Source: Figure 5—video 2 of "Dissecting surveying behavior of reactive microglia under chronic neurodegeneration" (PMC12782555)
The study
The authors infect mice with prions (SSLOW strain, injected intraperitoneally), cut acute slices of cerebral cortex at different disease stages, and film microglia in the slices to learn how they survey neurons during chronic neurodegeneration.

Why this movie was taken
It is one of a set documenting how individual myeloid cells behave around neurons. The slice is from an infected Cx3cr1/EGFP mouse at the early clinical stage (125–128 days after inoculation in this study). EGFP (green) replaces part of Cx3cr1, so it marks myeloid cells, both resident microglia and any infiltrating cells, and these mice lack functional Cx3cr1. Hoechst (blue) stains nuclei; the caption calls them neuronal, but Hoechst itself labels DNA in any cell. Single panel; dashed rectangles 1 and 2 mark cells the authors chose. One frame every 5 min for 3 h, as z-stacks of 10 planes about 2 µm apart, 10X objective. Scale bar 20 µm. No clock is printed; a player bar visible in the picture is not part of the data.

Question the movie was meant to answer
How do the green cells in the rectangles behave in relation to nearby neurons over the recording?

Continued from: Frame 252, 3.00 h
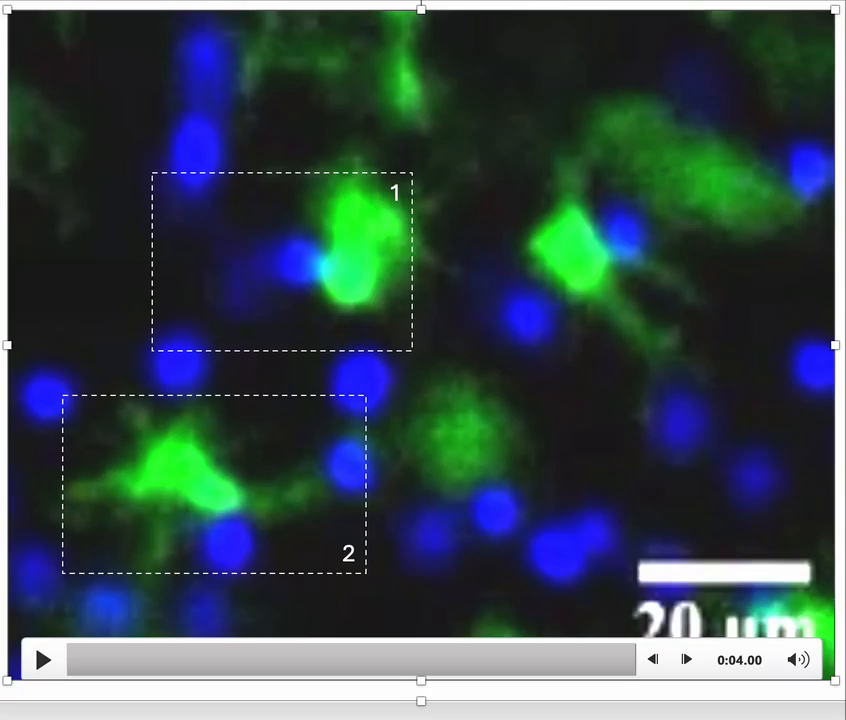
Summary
Reactive myeloid cells remodel their processes to sample neighbouring cells, and sometimes shift the soma. Cx3cr1 is absent, so other cues must guide them. From the player bar, tissue runs from 0 to about 175 min in 5 min steps; labels before 0.63 h hold the first view and those after about 2 h the last.

Cell 1 stayed beside one nucleus throughout. Its process toward a dimmer neighbour thinned from 10 min (label 0.69 h) and was gone by about 55 min (1.06 h); the cell had rounded by 75 min (1.22 h) and narrowed by 155 min (1.85 h). EGFP overlapped nearly half of the nucleus in projection at about 20 min, then only about a quarter.

Cell 2 bridged to its adjacent nucleus by about 25 min and grew an opposite branch by about 55 min, whose fine tip met a further nucleus by about 75 min and withdrew by 105 min. Meanwhile its soma followed the branch, moving about 10 µm relative to the nuclei, mostly between 25 and 105 min, then held that place while probing with fine arms. Actin protrusion and rear contraction probably drove this. In the study's uninfected slice, 11 of 13 tracked somata moved less than about 3 µm over 2.5 h, so cell 2's shift exceeds what most surveying cells do there.

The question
Partly answered. Cell 1 maintained close, lasting proximity to one nucleus (0.00, 0.69, 1.22, 1.85 and 3.00 h labels), with a partial overlap that shrank rather than closed. This resembles the partial envelopment of neurons by microglia seen in fixed prion-infected cortex, which rarely proceeds to full engulfment (PMC11601909). Cell 2 was more mobile: the gap to its adjacent nucleus widened from about 2 to 10 µm, while a thin arm spanned it (0.82–3.00 h). Its soma slid across the nucleus below, faint at the start, and ended on that nucleus's other side, without clearly settling on a new one. Hoechst cannot identify those nuclei as neuronal, and 10X projections cannot prove membrane contact.

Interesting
1. Cell 2 kept an arm toward the nucleus its soma left, while the tip that had met a nucleus ahead withdrew. The trailing arm could be a tether, continued sampling or a passive tail. The arm is clear; its function is a guess. Membrane-labelled neurons at high resolution, with laser cutting of the arm, would test whether it holds or steers the cell.

2. The unboxed cell beside the far nucleus dimmed, withdrew, then elongated to about 25 µm and reached that nucleus again. This suggests repeated visits, with low confidence because movement in depth could mimic it. Full z-stack tracking would decide; Tmem119 or Ccr2 reporters could then help separate resident from infiltrating cells.

3. Many nuclei appeared or brightened during filming. The uninfected slice shows the same, with about four times as many detectable nuclei by the end, and its EGFP-positive somata also gain Hoechst. Progressive staining is therefore likelier than prion-driven membrane damage, though focal drift or general slice injury could add to it. It also means a pale patch inside a myeloid cell may be its own nucleus rather than an engulfed one. A longer pre-stain, depth beads and a dead-cell dye would separate these.

